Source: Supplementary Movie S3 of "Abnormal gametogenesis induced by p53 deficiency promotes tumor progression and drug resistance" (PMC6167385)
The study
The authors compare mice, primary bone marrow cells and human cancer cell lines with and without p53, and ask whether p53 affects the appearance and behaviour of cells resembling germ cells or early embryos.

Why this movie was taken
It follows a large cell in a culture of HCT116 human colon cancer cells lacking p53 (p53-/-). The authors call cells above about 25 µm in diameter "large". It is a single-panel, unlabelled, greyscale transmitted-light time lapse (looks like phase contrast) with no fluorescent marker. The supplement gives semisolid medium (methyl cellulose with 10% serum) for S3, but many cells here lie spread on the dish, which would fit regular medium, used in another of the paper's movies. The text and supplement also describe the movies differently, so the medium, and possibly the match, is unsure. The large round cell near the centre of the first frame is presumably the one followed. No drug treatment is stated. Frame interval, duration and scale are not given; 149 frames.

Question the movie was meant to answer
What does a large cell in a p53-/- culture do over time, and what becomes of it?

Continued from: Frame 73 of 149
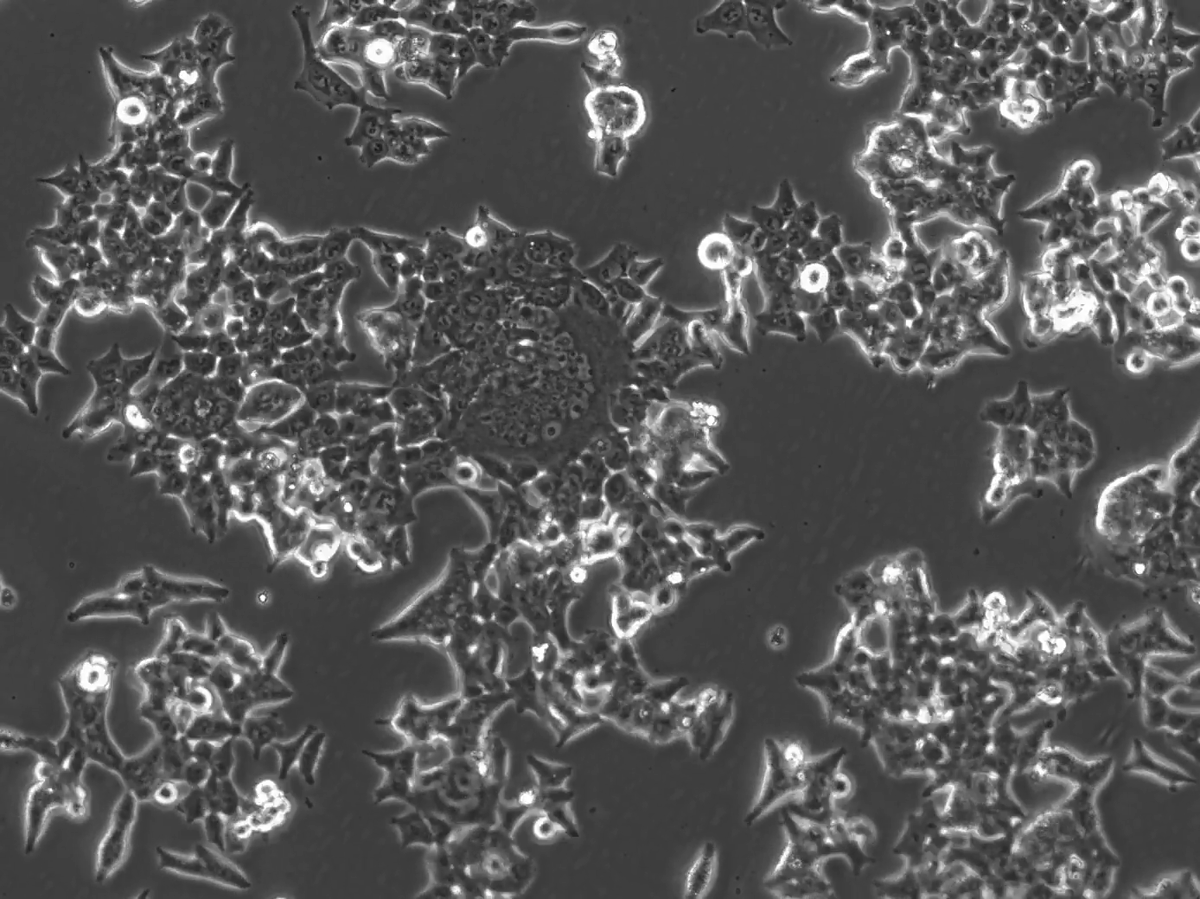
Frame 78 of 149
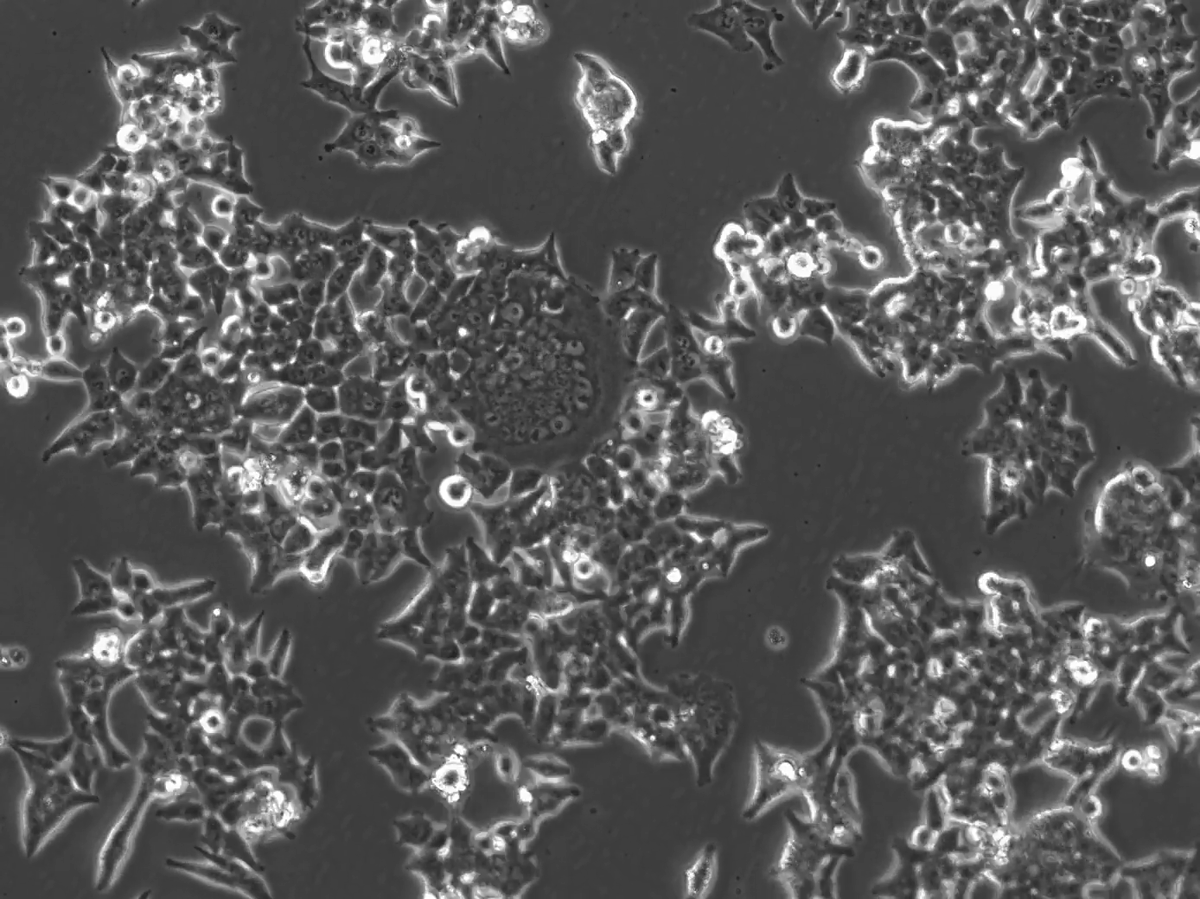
The giant stays flat and undivided, and its multinucleate character is now clearer. Twenty or more ring-like profiles, many with a central dot, sharpen from about frame 76 within one borderless territory and vary in size. They look like interphase nuclei with nucleoli, gathered centrally with a smooth, organelle-poor rim on the far side. Repeated failed divisions, with nuclear envelopes re-forming around scattered chromosome groups, could produce unequal nuclei like these. Fusion could too: the last fragments of the border with the granular patch on its upper left go by 77, and the two now grade into each other there, though simple overlap would look the same. Some rings may be vacuoles or engulfed cells. Small neighbours pack around its edge rather than emerging from it.

A small round cell beside its lower flank is probably a neighbour rounding for mitosis; I see no budding.

The islands spread and close several gaps between them. At the tip of the island below, a broad granular cell flattens from about frame 74, perhaps another giant. The dome at the right edge never becomes a free sphere, so mitosis there now looks less likely than contraction.

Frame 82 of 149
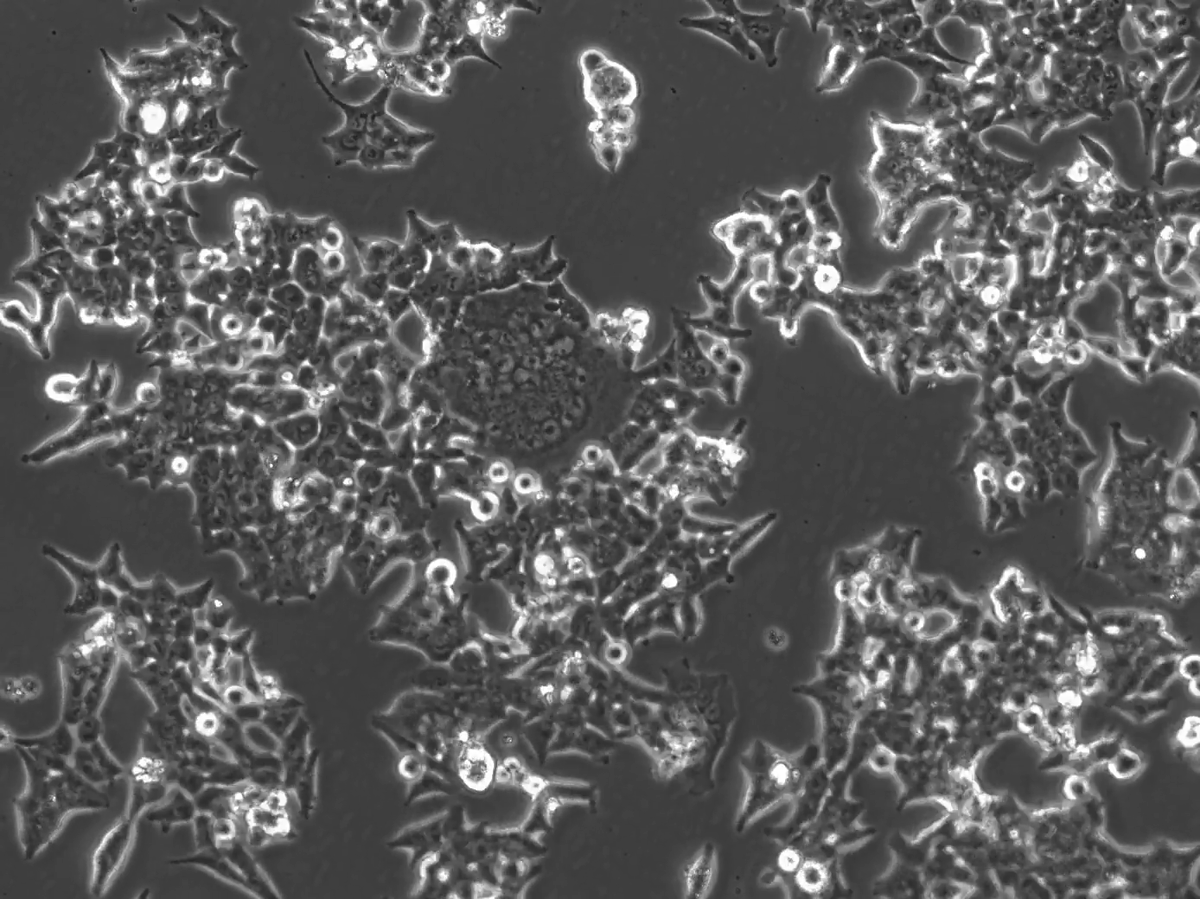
The giant cell keeps its flat, undivided, multinucleate state. Its ring-like profiles stay crowded in one borderless territory, although they are less crisp by frame 82, and the smooth rim on the far side persists but looks narrower. I see no furrow or budding, so it is probably still in interphase or arrested.

The activity is in its neighbours. Small cells at its upper right flank contract into a bright, rounded cluster by 81–82; they could be dividing, detaching or starting to die. Several small spheres also sit just below it, consistent with mitotic rounding among neighbours but not traceable to the giant. In the left island, gaps open at the margin while cells lower down flatten until their borders fade, so contacts there are being remodelled.

The dome at the right edge spreads again, supporting contraction over mitosis. In open space near the top, a large rounded cell keeps its own outline while small cells attached below it become two or three round bodies at 80–82. They are probably attached neighbours rounding up; I do not see them bud from the large cell.

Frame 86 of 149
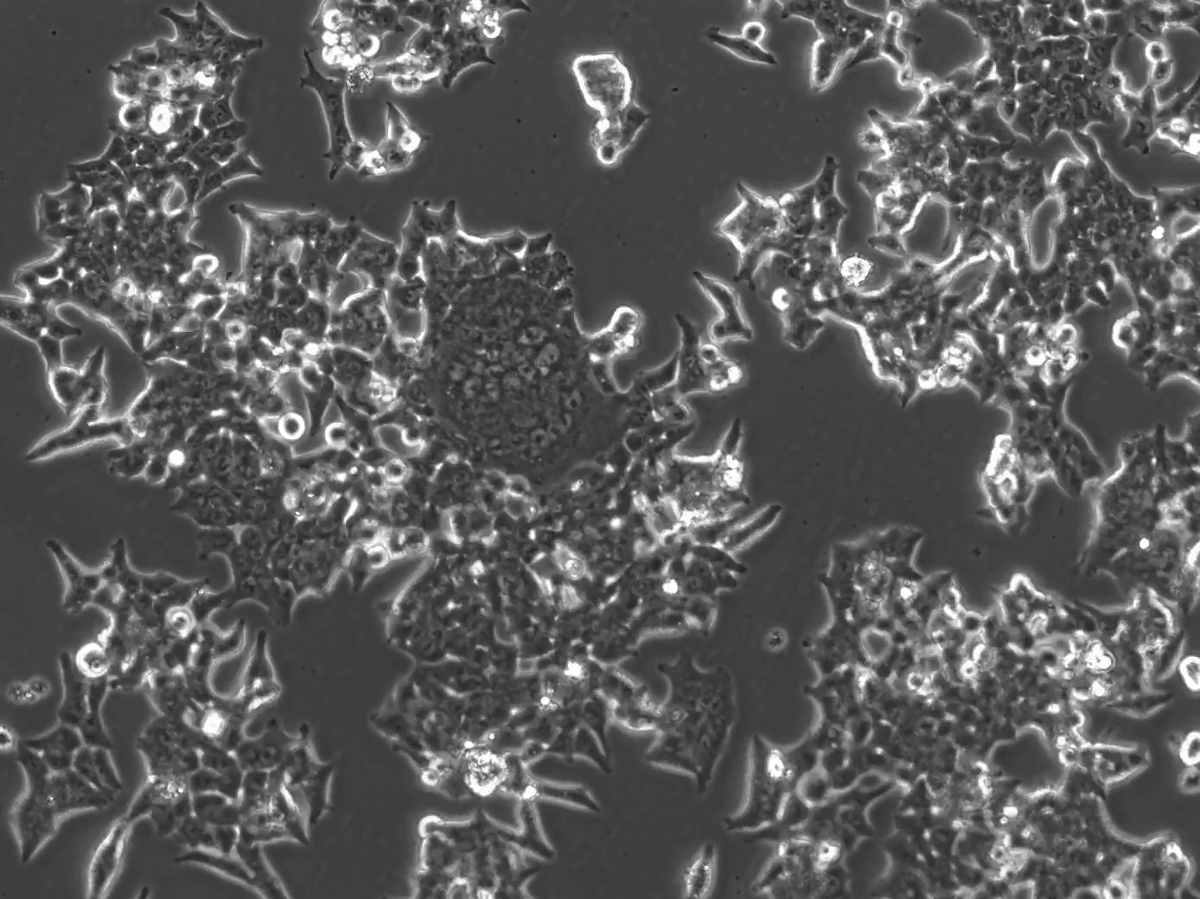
The giant remains a single flat, multinucleate cell, with no rounding, furrow or budding. Its nucleus-like rings keep much the same arrangement, and one larger pale body on the upper right of the cluster holds its place throughout. Such stable positions fit nuclei held in one shared cytoplasm better than small cells crawling beneath it. The smooth rim persists along the lower right side.

The small neighbours are much more dynamic. The spheres below the giant lose their bright outlines by about frame 84 and blend into the flat layer, consistent with cells respreading after mitosis, though I cannot pair the daughters. A larger sphere in the lower island becomes granular at 84 and then flattens, while the gap beside it closes. The contracted cluster on the giant's upper right flank elongates and rounds again but does not break up, so early death there looks less likely.

The free group near the top keeps its large body while small cells below it begin spreading, favouring attached neighbours over fragments. In the island below, a bright sphere becomes coarsely blebbed by 86: death or late mitosis.

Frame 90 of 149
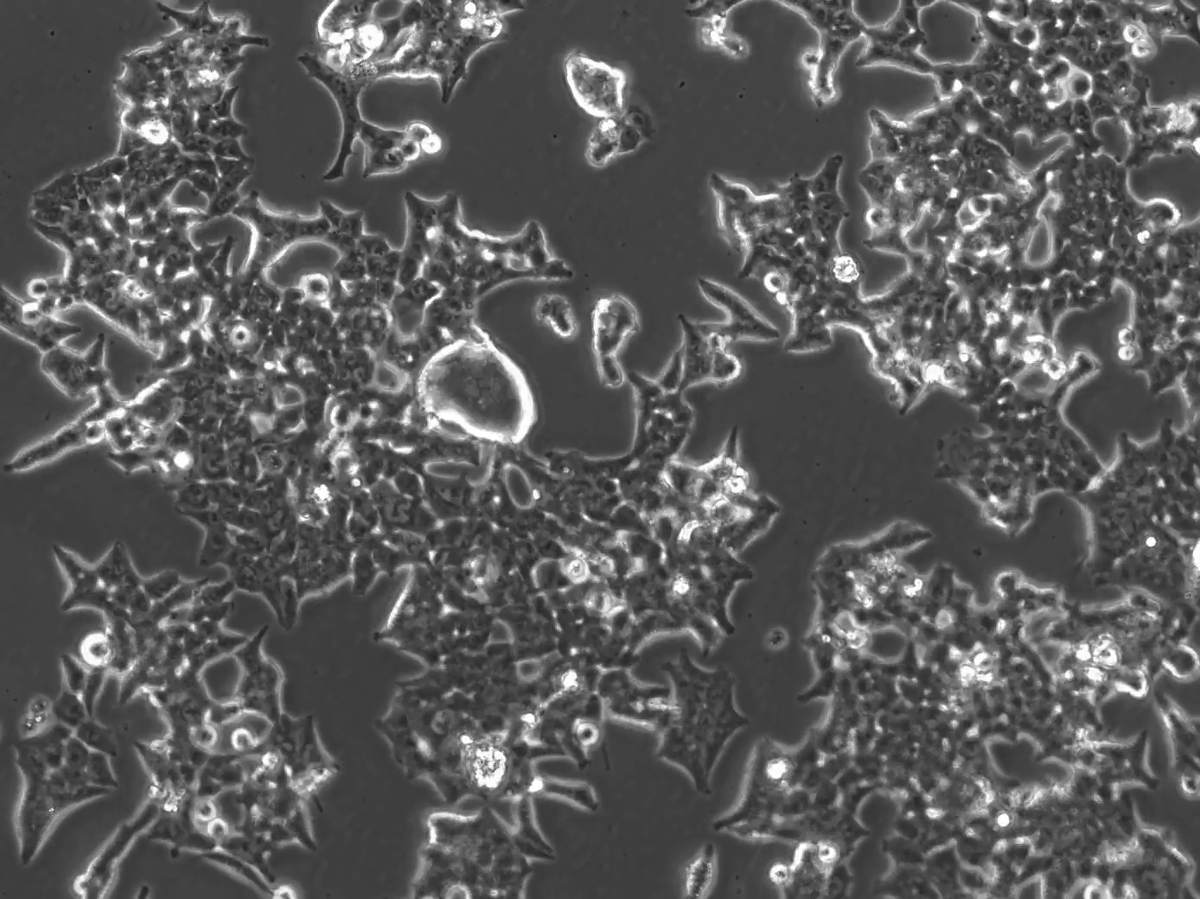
The giant cell now appears to enter mitosis again, about 55 frames after it rounded at 33. Its nucleus-like rings and central dots remain visible at frame 87, then vanish across the whole territory by 88, leaving nearly uniform cytoplasm while neighbouring cells keep their detail. By 89 the sheet pulls into a polygon with thick, bright edges, and by 90 it is a compact oval dome still tethered to neighbours. Loss of the rings before rounding fits nuclear envelope breakdown and nucleolar disassembly, followed by adhesion loss and cortical contraction. Near-simultaneous loss suggests many nuclei sharing one cytoplasm and one mitotic signal, probably CDK1–cyclin B. Chromosomes are not resolved, so another contraction or early death remains possible, though I see no blebbing.

This makes permanent arrest unlikely and strengthens a failed mitosis around frames 33–43. The retreat exposes mainly bare dish on the upper right, with a few small cells left behind, so the patch was not a layer of hidden small cells there.

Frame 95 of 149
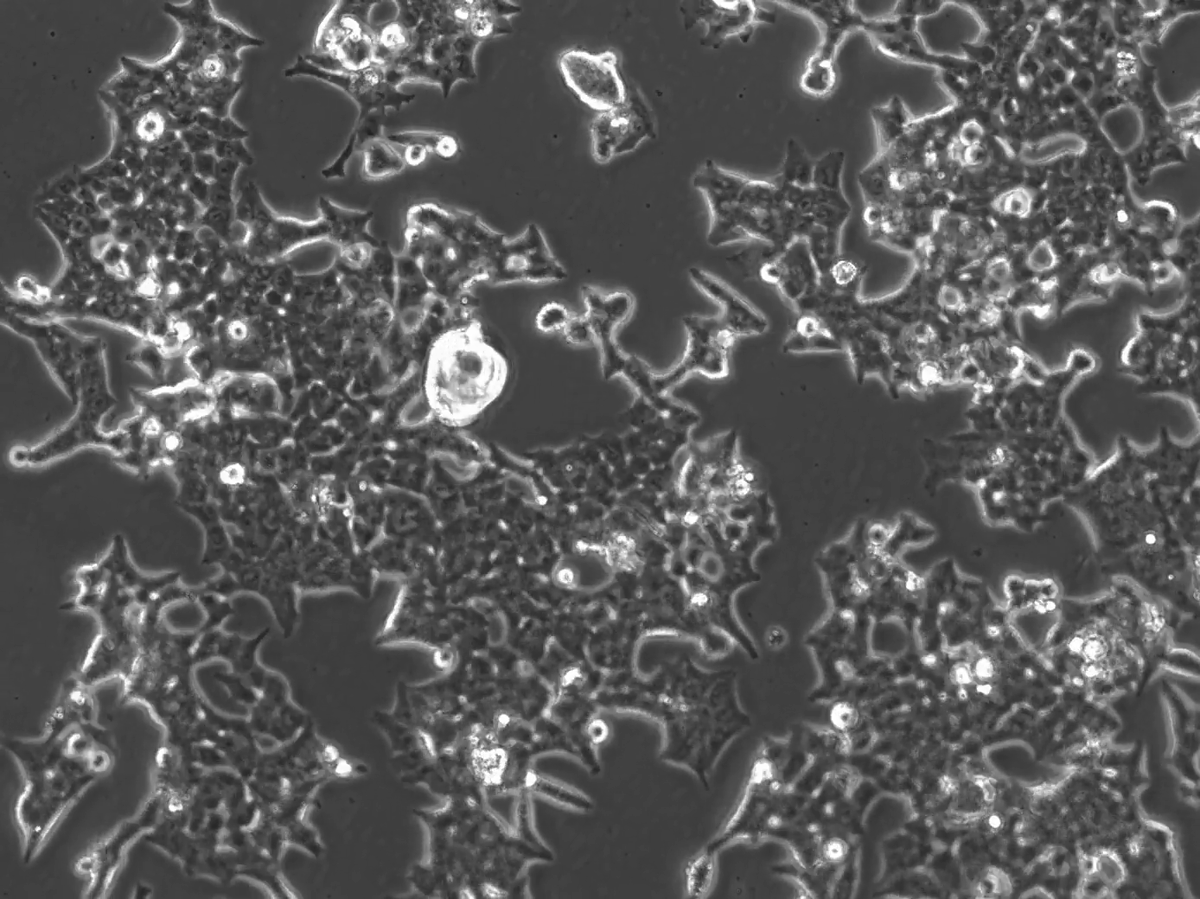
The giant cell completes its rounding and stays rounded, consistent with a prolonged mitosis. Its dome tightens into a sphere by frames 92–93: the refractile rim thickens while the darker centre shrinks, as expected when cortical actomyosin tension and osmotic pressure make a flat cell tall. A thin strand, probably a retraction fibre or adhesion, still ties it to the island above.

From 94 its surface becomes uneven, and by 95 curved ridges divide a slightly elongated body into overlapping lobes. These could be the first furrows of a multipolar division, which extra centrosomes in a polyploid cell would favour, but cortical blebbing or early death could look similar. No daughter has separated.

The vacated dish stays largely bare, while small cells at its far side spread and link up. In the left island another broad cell draws in its edges without becoming a sphere. The blebbed cell in the lower island has still not respread, making death likelier than late mitosis.

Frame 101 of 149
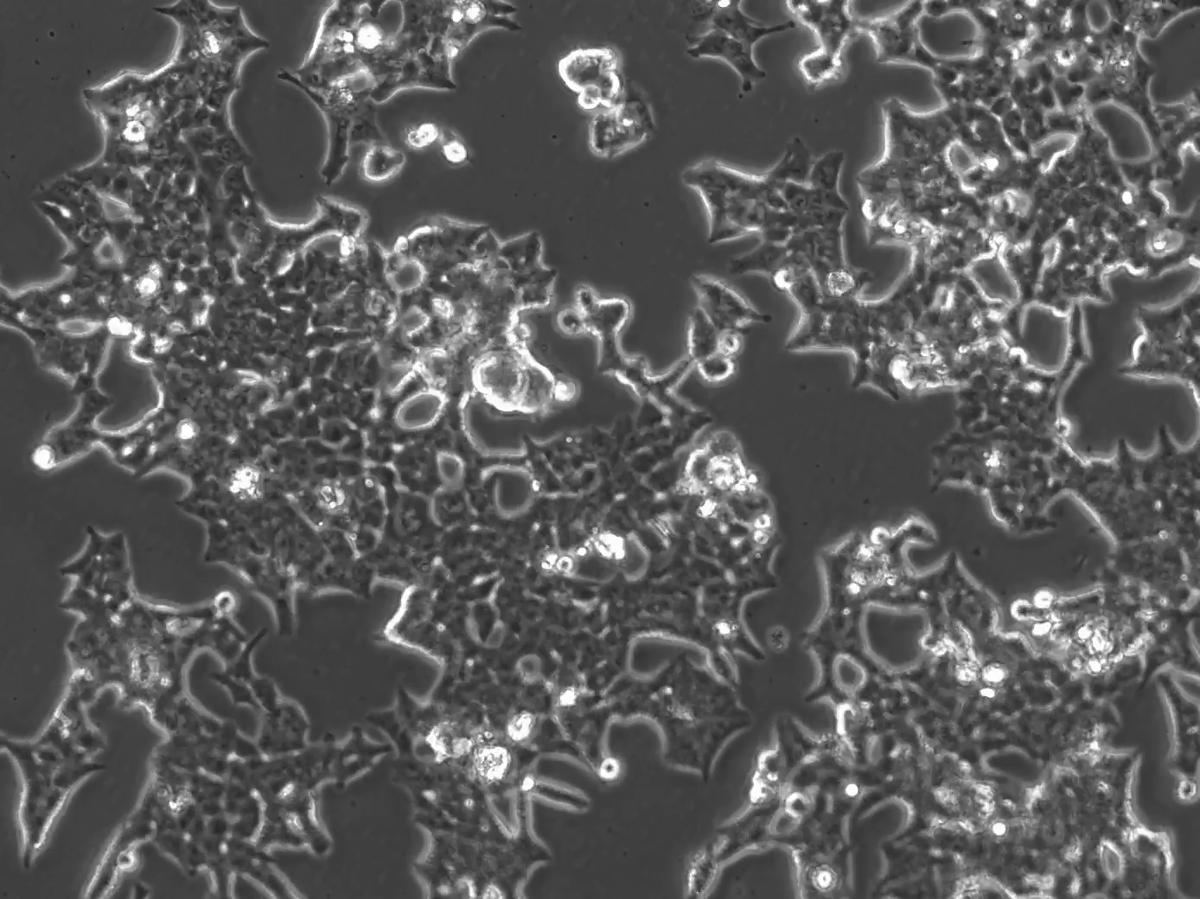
The giant cell attempts to divide, with violent cortical activity, and comes apart unequally. At frame 96 a deep cleft separates a smaller upper lobe from a larger lower one, which supports late mitosis over simple contraction. By 97 much of the body has burst into a coarse, blebbing mass beside a compact refractile part. Uneven cortical tension, with membrane detaching from actin, could produce this during disordered, perhaps multipolar, cytokinesis; apoptotic fragmentation would look similar at first.

Recovery follows. The blebs subside from 98, and by 101 the upper granular material has flattened into the island, while one large, bright-rimmed body stays rounded beside a small sphere. Respreading argues against wholesale death. Probably part of the giant has separated or respread, but connections and nuclei are unresolved, so regression to one cell remains possible. The smooth ovals nearby may be gaps rather than daughters.

In the left island, a small sphere turns blebbed at 96 and stays so, probably dying. The free cell near the top also becomes lobed.

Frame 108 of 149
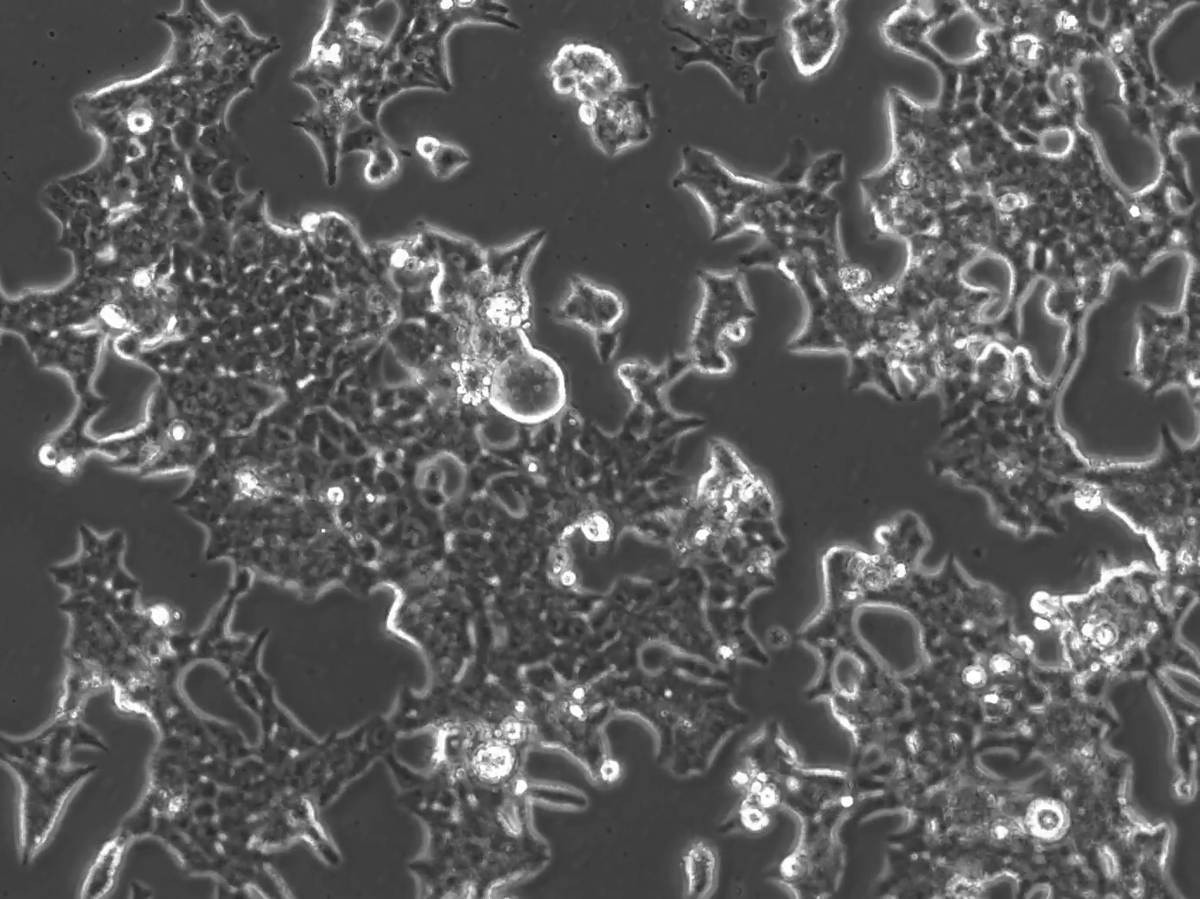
The part of the giant that stayed round now looks less like a mitotic body and more like a swollen, possibly failing one. The small sphere beside it is gone by frame 102, probably a retracted bleb. Its internal ridges fade by 103–105, and by 108 it is a smooth, taut sphere with a pale, finely granular interior. Overall size changes little, so dilution of the contents, or membrane lifting off the cortex as one giant bleb, fits better than continuing cytokinesis. A viable cell held rounded remains possible.

Bead-like blebs erupt beside it, above at 106 and on its left by 108. They suggest apoptosis of adjacent parts of the giant or of small neighbours, so I trust the recovery I described at frame 101 less. I see no viable daughter emerging.

Near the top, one of a free pair of small spheres flattens and attaches. In the lower right island another large cell is blebbed at 103, then stays round, its fate open.

